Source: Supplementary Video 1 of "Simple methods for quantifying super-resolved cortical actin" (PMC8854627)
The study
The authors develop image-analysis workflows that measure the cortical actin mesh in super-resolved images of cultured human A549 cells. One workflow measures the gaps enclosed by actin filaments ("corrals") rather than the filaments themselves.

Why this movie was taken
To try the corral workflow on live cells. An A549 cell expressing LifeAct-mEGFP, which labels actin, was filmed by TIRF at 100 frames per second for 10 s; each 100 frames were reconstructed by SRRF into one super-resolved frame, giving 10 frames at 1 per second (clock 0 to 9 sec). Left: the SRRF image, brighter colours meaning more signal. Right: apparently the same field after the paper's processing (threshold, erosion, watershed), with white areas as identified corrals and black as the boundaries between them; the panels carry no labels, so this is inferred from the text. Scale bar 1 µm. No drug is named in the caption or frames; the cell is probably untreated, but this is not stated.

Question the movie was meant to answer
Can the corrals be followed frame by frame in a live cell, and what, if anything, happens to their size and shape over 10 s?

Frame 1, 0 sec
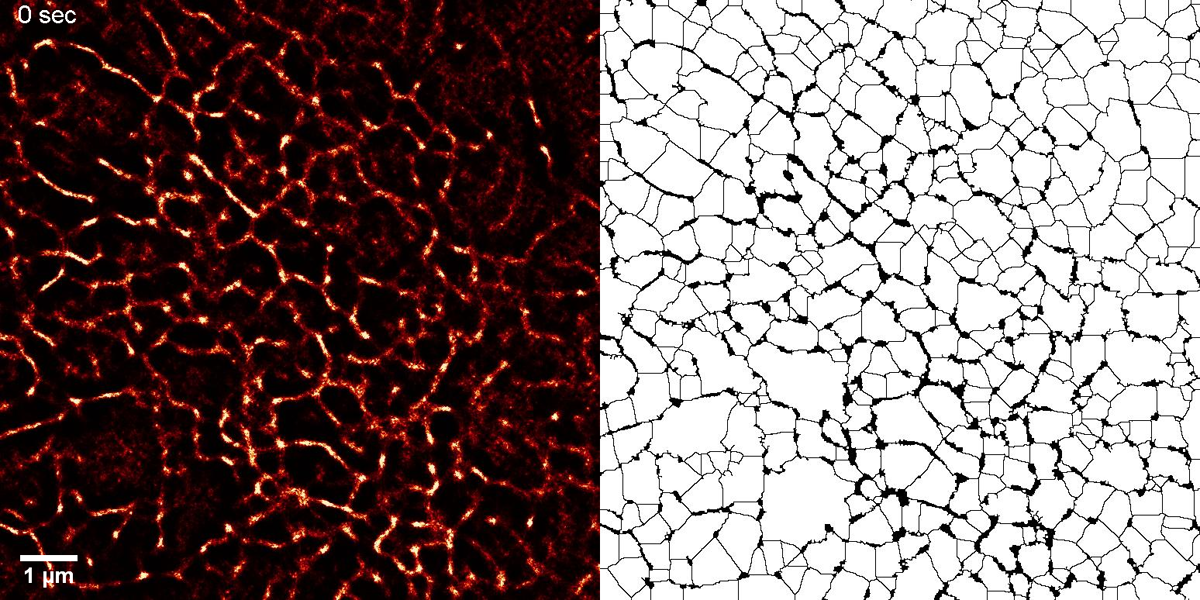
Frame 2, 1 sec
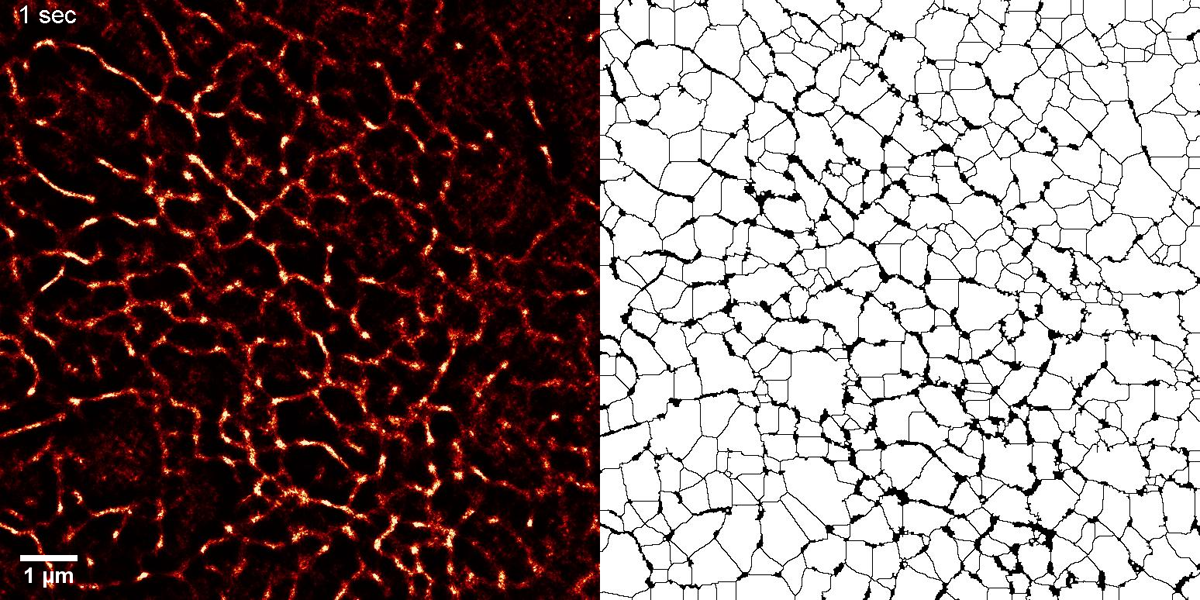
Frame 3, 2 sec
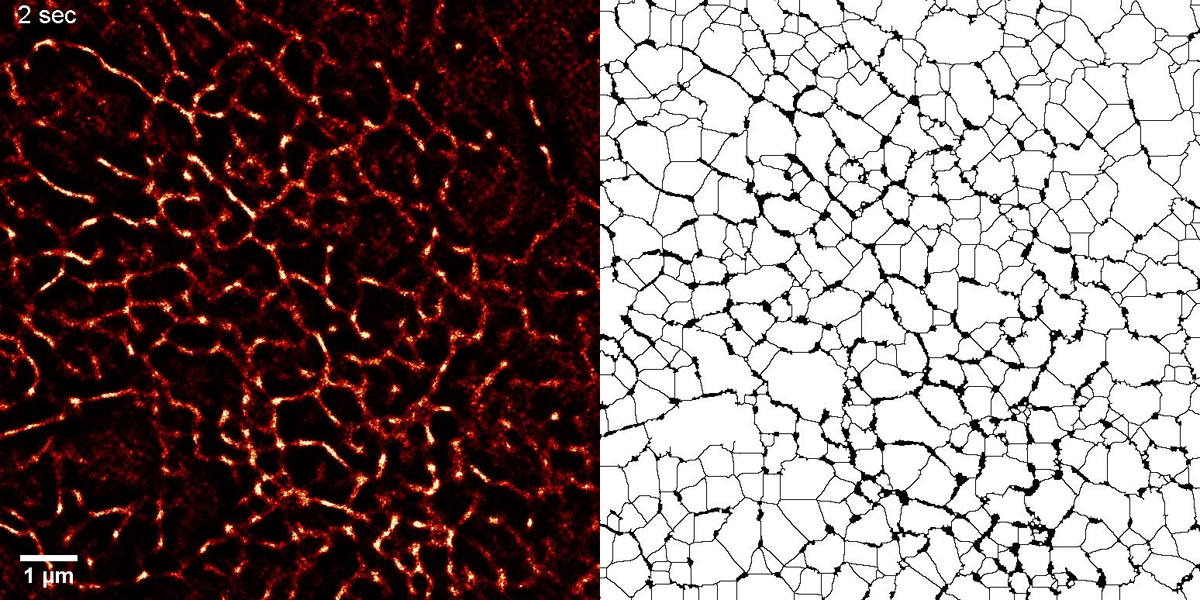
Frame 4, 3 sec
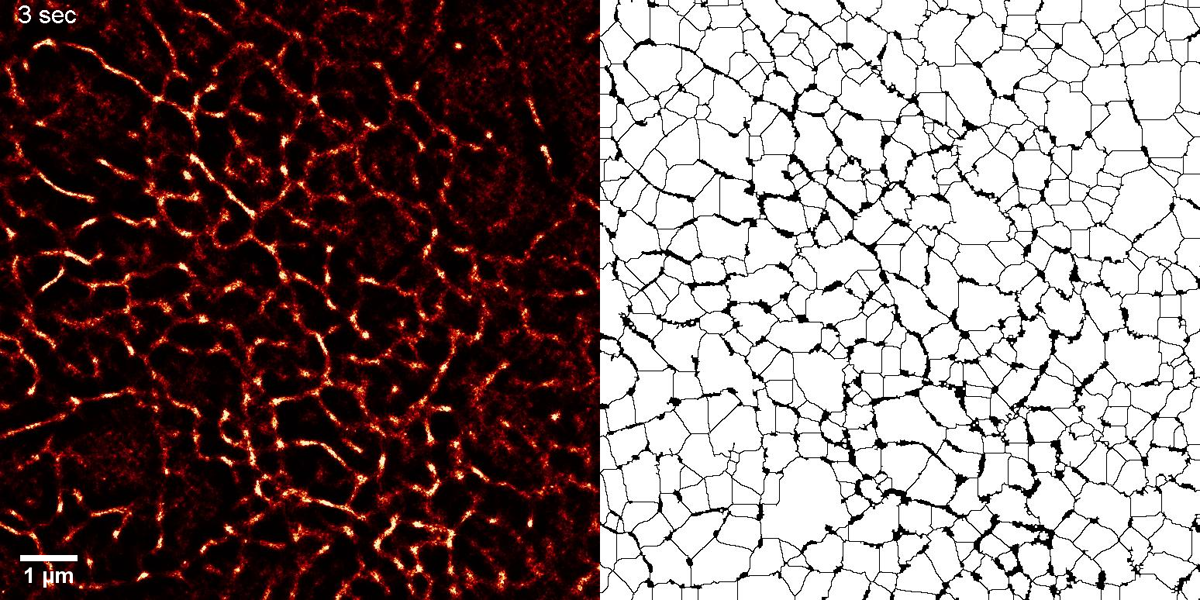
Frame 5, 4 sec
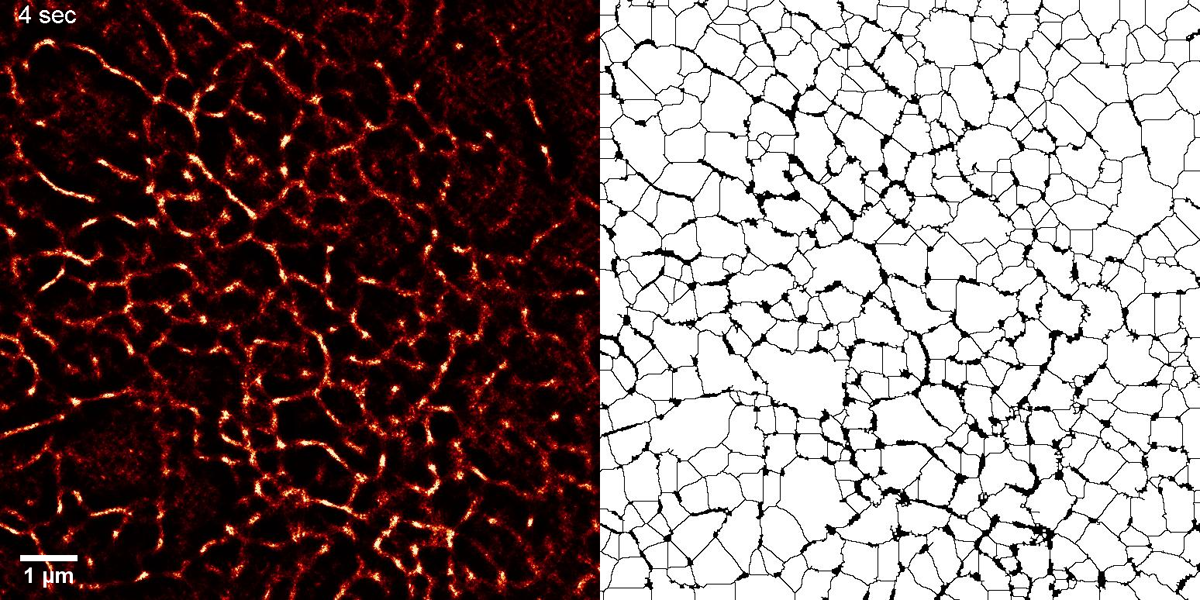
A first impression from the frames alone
Faint dividers recur in nearly the same places, suggesting a weak but lasting secondary actin scaffold. Seen and measured in the notes: about four-fifths of thin-boundary length is found again within roughly 50 nm a second later, against under half by chance. Many corrals also reopen and close along similar outlines. Inference: the cortex may have two tiers, bright bundles and a fainter network that is spatially stable but near the detection limit. If so, much of the apparent splitting and merging is intermittent detection of real fences. Caution: a watershed line can recur simply because the stable thick borders around it constrain it geometrically, and the chance level may not account for that.

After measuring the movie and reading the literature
Recurring faint corral walls mostly mark weaker actin
In the one living cell filmed, thin computer-drawn walls that keep returning to the same place over 10 seconds mostly lie on dimmer strands of actin, while those that come and go are often drawn across empty gaps, and nothing shows that the dim strands form a separate scaffold.

First, what could not be tested. There is one live cell, no raw stack and no second live movie, so neither a fixed SRRF pattern nor barrier function can be settled, and nothing here extends beyond this cell.

The question is whether the thin dividers between actin corrals are weak fences that stay put, or lines the watershed draws for geometric reasons.

The recurrence is real. Two-thirds of thin-boundary length is found within 50 nm one second later, against one-third by chance, and this hardly decays by nine seconds. The reported four-fifths needs about 72 nm tolerance.

Geometry alone does not explain it. Watershed on the thick strands alone matched only 31% of real thin length, near the 25% chance level; relocated specks gave 34% recurrence, and the real specks restored 66%. When separate frames chose the lines and measured the signal, lines recurring four times of four carried a LifeAct ridge in 99 of 99 tiles, and in 82 of 86 when far from any thick strand. Lines that never recurred carried none overall, with 44 of 99 tiles positive.

"Secondary scaffold" goes further than the data. Retention rises smoothly with brightness, and 552 persistent segments show a single peak. Planted controls show that this would expose a well-populated tier four times dimmer, but would miss tiers two-fold apart. One mesh with strands of all strengths is the simpler reading, not a proven one.

The dividers are also a mixture. About 30% of thin length has no above-threshold signal close by, is strongly axis-aligned and has almost no ridge; its transient part runs through dark troughs. Of 821 segments lost from one second to the next, 36% have a clear ridge in other frames, against 20% of randomly placed ones. Missed detection therefore clearly explains only a minority of apparent splits and merges, although lost segments do remain slightly brighter than their flanks.

A small residue stays open: fully recurrent bridges away from detected actin keep a weak ridge, but it is no longer distinguishable from zero beyond 7 px (about 125 nm), as spill from strands would give. SRRF is known to be non-linear and artefact-prone.

The paper calls corrals fairly stable, overlays all ten segmentations in Fig. 4b and admits over-segmentation. Supplementary Fig. S4 could not be displayed. Sadegh and colleagues found 84% of watershed lines covered by actin in fixed cells and proposed a self-similar mesh. What is left as new is modest: in this movie, a wall's persistence over several frames was a usable guide to whether LifeAct signal lay beneath it.

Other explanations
A. Pure watershed geometry: about 0.05 as the whole story, but a real part. For: about 30% of thin length has no above-threshold pixel within 3 px, is 41% axis-aligned (17% if isotropic), recurs 49% vs 33% chance and has contrast only 2.8; its 0/4 part lies in troughs (-3.4). Against: thick-only and random-speck nulls fail.
B. A distinct secondary scaffold: about 0.1 if sharply dimmer; overlapping tiers cannot be excluded. For: pixel-level mixtures. Against: one mode and one-component BIC over 552 segments, and smooth retention.
C. Fixed-position SRRF or camera pattern: about 0.05 as main cause. For: high-pass correlation of 0.66-0.73 lasting 9 s even in dim zones and faint checker texture in the mean image. Against: lines follow curved strands; among fully recurrent bridges, oblique ones have as much contrast as axis-aligned ones (8.1 vs 7.0). Not excluded for the dimmest lines.
D. Much of the splitting and merging is missed real fences: supported only for a minority. Of 821 lost segments 36% have held-out signal over 1.5x flanks, against 77% of 1,357 kept and 20% of 272 randomly placed. Against my reading: median on-line signal of lost segments still exceeds flanks (32 vs 25), so weak actin may underlie more of them, and signal at undrawn consensus places (26-41) stays above surroundings (17-18).

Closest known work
Nearest, opened: PMC5500227 (Sadegh 2017). Same: watershed compartments in super-resolved cortical actin; 84 ± 4% of the watershed meshwork covered by actin (9 fixed cells); actin called fairly persistent over 2 s; warning that faint single filaments may be missed; self-similar mesh. Differs: HEK cells, PALM and STORM, and no per-line recurrence reported in the passages read. 
PMC5708734 (opened): live LifeAct-mGFP imaging showing a thin actin meshwork with stress fibres and node-like clusters; tracks clusters, not dividers. 
PMC10703683 (opened): SRRF can suffer artefacts, including macro-pixel artefacts, and lacks signal linearity. 
PMC3426786 (abstract only): plant cells have fine, very dynamic filaments and thick, more stable bundles. 
Other searches gave no closer openly licensed match. Left as new: only the per-line recurrence with held-out signal, in one cell, and its use for sorting supported walls from bridges.

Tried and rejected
Choosing recurrent lines and measuring signal on the same frames is circular; replaced by the split in checks. The contrast of 82 includes pixels that are thick in other frames; excluding them gives 58, 46 and 39 at successively stricter distances. "Above-threshold pixel within 3 px" is too lenient as proof of actin (70% of thin length, but 49% of random pixels); within 1 px it is 48% vs 28%, so roughly half of thin length is not on above-threshold signal. My pipeline copy is approximate (0.76-0.78 mutual match) but gives similar recurrence (68%). Thick-only lines absent from the real map (contrast -10) are a selected set and are not used as a null. Spectra of the mean image showed no clear grid peak but had no positive control. Pixel-level mixture fits treat neighbouring pixels as independent and were replaced by segments. Checks stopped on errors: a check was rerun as a check, and the missing tier test of a check as a check.

